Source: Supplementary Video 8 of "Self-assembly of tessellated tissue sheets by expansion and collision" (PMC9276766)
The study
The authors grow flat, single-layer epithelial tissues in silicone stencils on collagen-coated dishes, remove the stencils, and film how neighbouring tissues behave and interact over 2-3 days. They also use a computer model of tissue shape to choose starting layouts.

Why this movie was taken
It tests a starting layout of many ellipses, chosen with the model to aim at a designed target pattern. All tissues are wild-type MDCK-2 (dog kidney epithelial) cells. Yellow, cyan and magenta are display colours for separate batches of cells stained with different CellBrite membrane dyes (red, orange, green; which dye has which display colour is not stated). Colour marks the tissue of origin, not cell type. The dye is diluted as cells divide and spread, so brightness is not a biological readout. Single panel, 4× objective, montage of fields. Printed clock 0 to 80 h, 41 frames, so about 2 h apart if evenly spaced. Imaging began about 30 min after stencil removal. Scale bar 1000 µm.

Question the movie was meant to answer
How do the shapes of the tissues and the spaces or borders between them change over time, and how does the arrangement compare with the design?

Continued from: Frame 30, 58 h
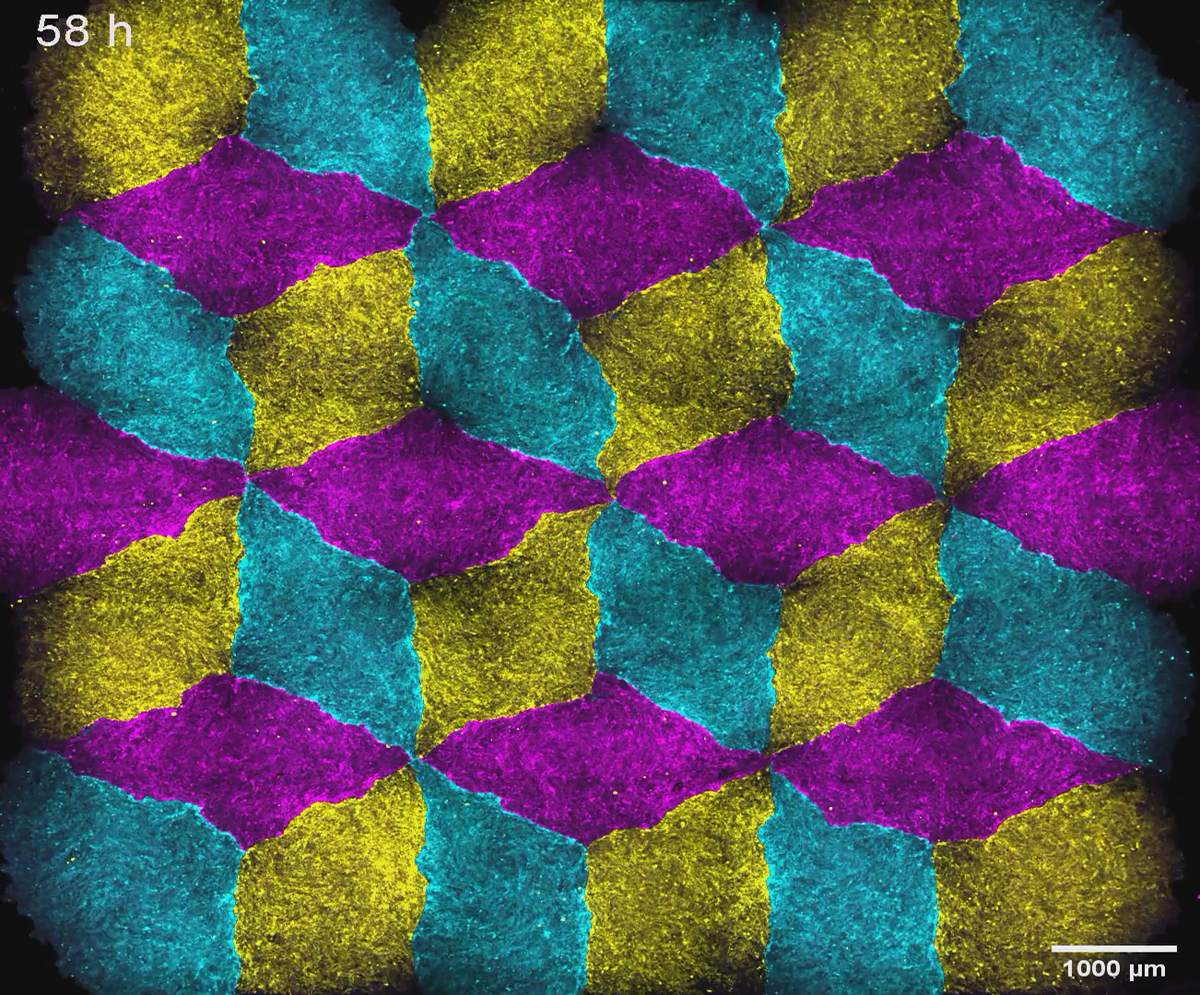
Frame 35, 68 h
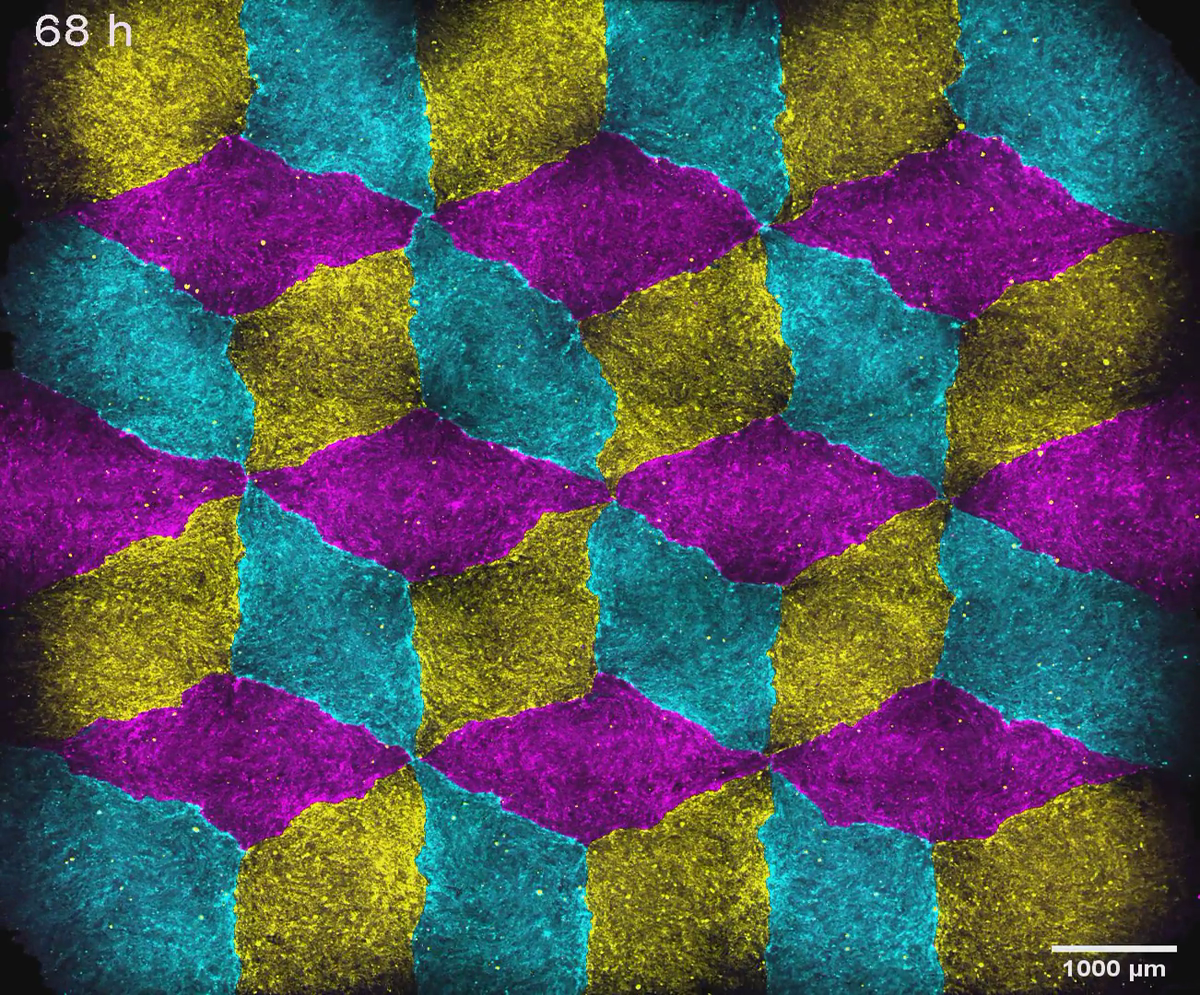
The tiling has become mechanically quiet inside while its outer rim keeps growing. Interior borders stay in place for these 10 h, with no visible invasion and even their small waves preserved. The tissue interiors are just as still: their dye texture keeps its pattern and drifts only about 2 µm. Little cell shuffling can therefore be going on, and crowding that has slowed cell motion, as in other confluent MDCK sheets, becomes a strong explanation. Quiet borders on their own do not show that border tension is low, because immobile cells would hold them in place either way. The tip clusters also keep their layout, in most of them an opposing pair meeting between separated tips.

The outermost tissues still spread into free space, advancing roughly 100 µm or more where the margin remains visible, and fill the notches between neighbours, so cells have not generally lost motility. Compact bright spots increase over the sheet. Many of those on the other two batches carry mainly the signal of one particular batch rather than of the tissue beneath. They may be drifted shed cells or debris, or dead material that glows in that channel, so they are weak evidence that the tissue beneath is extruding cells.

The rhombic, tumbling-block-like arrangement is therefore holding as a stable pattern.

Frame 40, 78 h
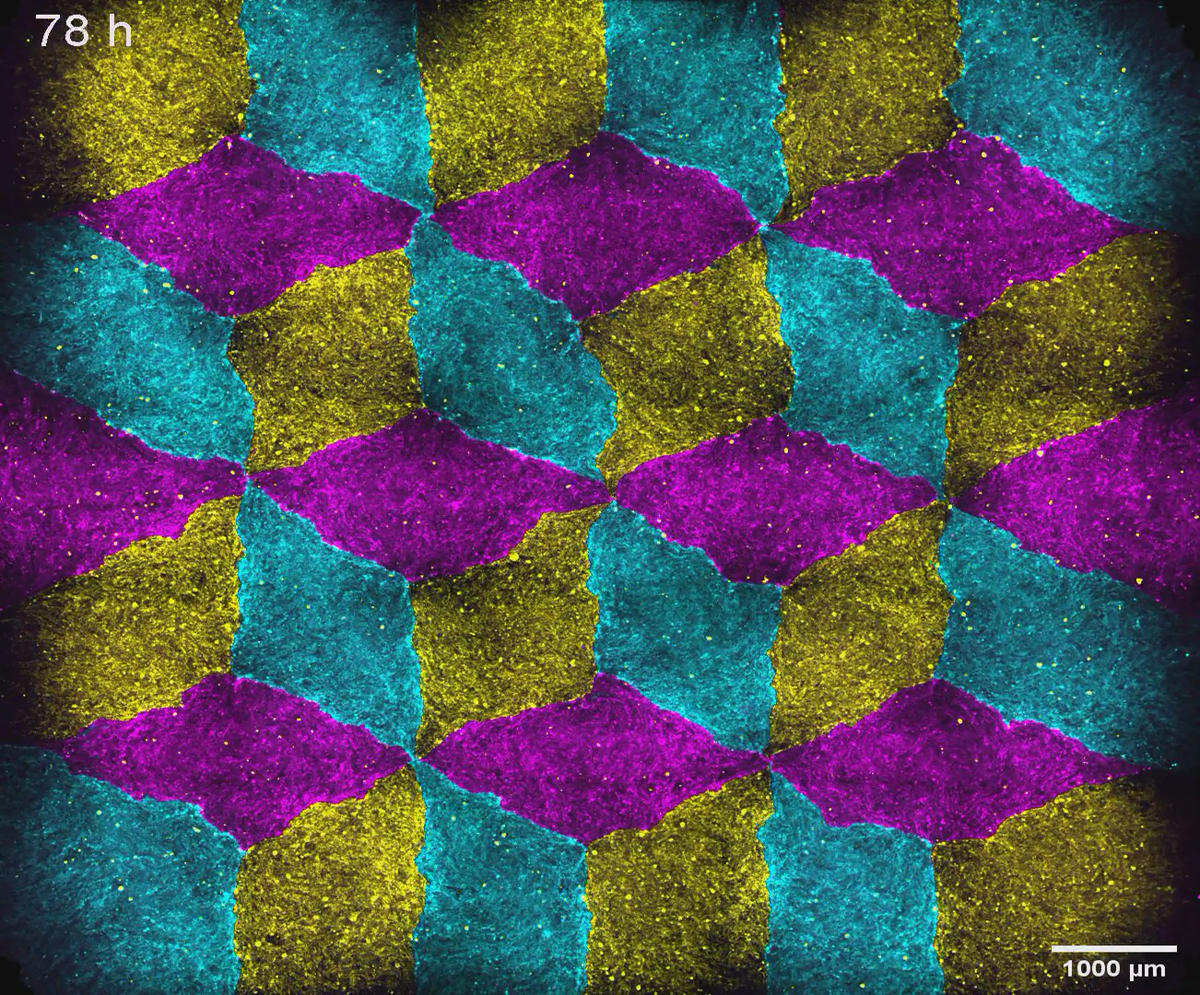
The tiling has reached a steady state: over these 10 h no interior border or tip cluster shifts noticeably, and no tissue visibly invades another. Most borders have now held for about 20 h or more since the last gaps closed, and their waves still have not smoothed. The interior dye texture is equally fixed, moving under about 2 µm, so the cells look almost immobile. The pattern may thus be held by crowding alone, by balanced neighbours or by both; division without displacement could still occur unseen.

Only the outer rim clearly changes. Its cells keep filling perimeter notches and spreading beyond the imaged area, so further advance there can no longer be measured well.

Compact bright spots become more numerous across all three tissue types, but on the other two batches many of them carry mainly one batch's signal, so they need not come from the cells beneath. One larger spot, first visible beside a border at about 68 h, grows and persists. Shed cells are plausible, but debris or autofluorescent dead material cannot be excluded, and the sheet shows no lasting holes.

The arrangement matches a tumbling-block design in its general neighbour layout, with three-way meetings and star-like clusters of six. Its geometry is less exact: the rhombi have wavy sides, differ in shape, and most clusters are bridged by one opposing pair instead of meeting at a point.

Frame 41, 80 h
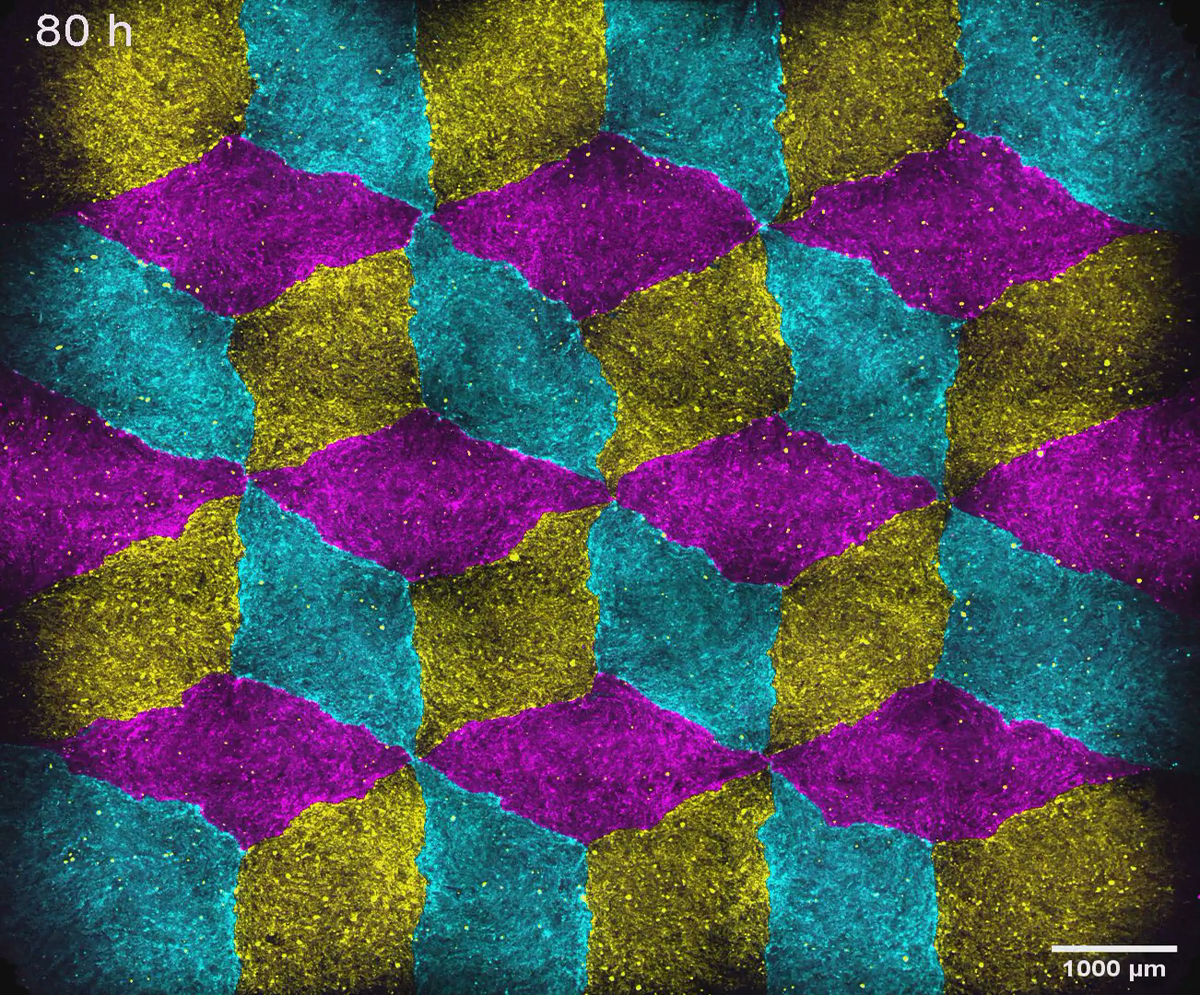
The tiling stays at steady state to the end of the movie: over these last 2 h no interior border, border wave or tip cluster moves detectably, the interior texture is fixed, and no tissue visibly invades another. About two-thirds of the bright spots lying on other batches' tissues also stay where they are, while the rest move or vanish. Most are therefore attached or settled for hours and some are loose, which fits a mixture of shed cells and debris. The larger spot at one border stays put.

Overall, migrating fronts turned separate ellipses into interlocking rhombi, and contact largely fixed each border where two fronts met, with later shifts usually of only tens of micrometres. Starting shape and spacing therefore probably set the pattern, with no need for differences in cell type. The neighbour arrangement resembles a tumbling-block design, while fingers and uneven starting edges probably account for the wavy sides. Most six-tip clusters end bridged by one opposing pair, usually the one whose tips closed the gap first. The movie cannot separate balanced pushing from crowding that has immobilised the cells. Near-still interiors show that immobility is real by the end, but borders were already nearly stationary while cells still moved, so both probably contribute.

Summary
Separate MDCK monolayers expand into free space until they meet, and contact then largely fixes where each border lies. At 0 h the tissues were smooth ellipses about four times longer than wide. By 4–10 h their margins had become fingered, probably through leader cells pulling cadherin-linked followers, while division probably supplied more cells. Finger relief peaked near 14 h. Similar advance on all sides made the tissues plumper, roughly 3:1 by 20 h.

First contacts appeared at about 16 h, at least one led by a finger. About nine in ten neighbouring pairs touched by 28 h and all by 34 h, and borders zipped along the flanks, enclosing triangular gaps and tip-cluster holes. Cells closed these from all sides, generally the smallest first, and the last sealed by about 56–58 h.

Motion inside the tissues slowed from roughly 9 µm/h at 28 h to about 1 µm/h by 48 h, before the last gaps closed. From 58 to 80 h, interiors and borders were almost still, without visible invasion, while outer tissues kept spreading. Loss of free edge, balanced neighbours and crowding probably stopped interior expansion together; the movie cannot fully separate them.

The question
The tissues change from ellipses to interlocking rhombi because neighbours stop them on four sides. The spaces change from one connected void to isolated triangles and small holes. The triangles end as three-way junctions; most tip-cluster holes end with one opposing pair meeting in the middle and the other tips roughly 80–200 µm or more apart. The movie shows the sequence clearly: separate tissues at 0 h, a network by 28–38 h, a nearly closed sheet at 48 h, and stable tiling at 68 and 80 h.

Comparison with the design is answered only partly, because the target is not shown. The arrangement resembles a tumbling-block tiling. Interior horizontal tissues end at about 1.7–2.1:1. An ideal 60° rhombus is 1.73:1, but the array as filmed is about 11% shorter in height than a regular 60° lattice, from the layout or the movie's aspect ratio, and predicts about 1.95:1. Most of the average departure from 1.73:1 is therefore not a tissue effect. Sides are wavy and sizes vary slightly. Perimeter tissues, lacking neighbours, stay incomplete.

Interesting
1. Border waves present by 32 h persist essentially unchanged to 80 h, although dye texture inside the tissues kept moving for many hours after contact. They may record the colliding fronts. I am fairly sure they persist, less sure why: low border tension early, then near-immobile cells, would both preserve them. Test: match finger positions to final waves, then laser-cut borders to measure recoil and relax crowding by stretching.

2. The six-tip clusters mostly do not form six-way points. They close with one opposing pair bridging the middle, usually the pair whose tips met first, and which batch bridges differs between clusters. The bridges then last to 80 h. Confidence is fairly high for the layout, moderate for first arrival as the cause. Test: shift single tips in the stencil to choose the bridging pair, and image the junctions at high magnification with E-cadherin and myosin markers.

3. Compact bright spots accumulate late over all tissues. On the other two batches, many carry mainly one batch's signal, and about two-thirds stay in place over 2 h. They could be settled shed cells or debris from that batch, or dead material that glows in its channel. Confidence in shedding from the tissue beneath is low. Test: an undyed control, nuclear and caspase reporters, washing the dish, and comparing crowded interiors with the spreading rim.

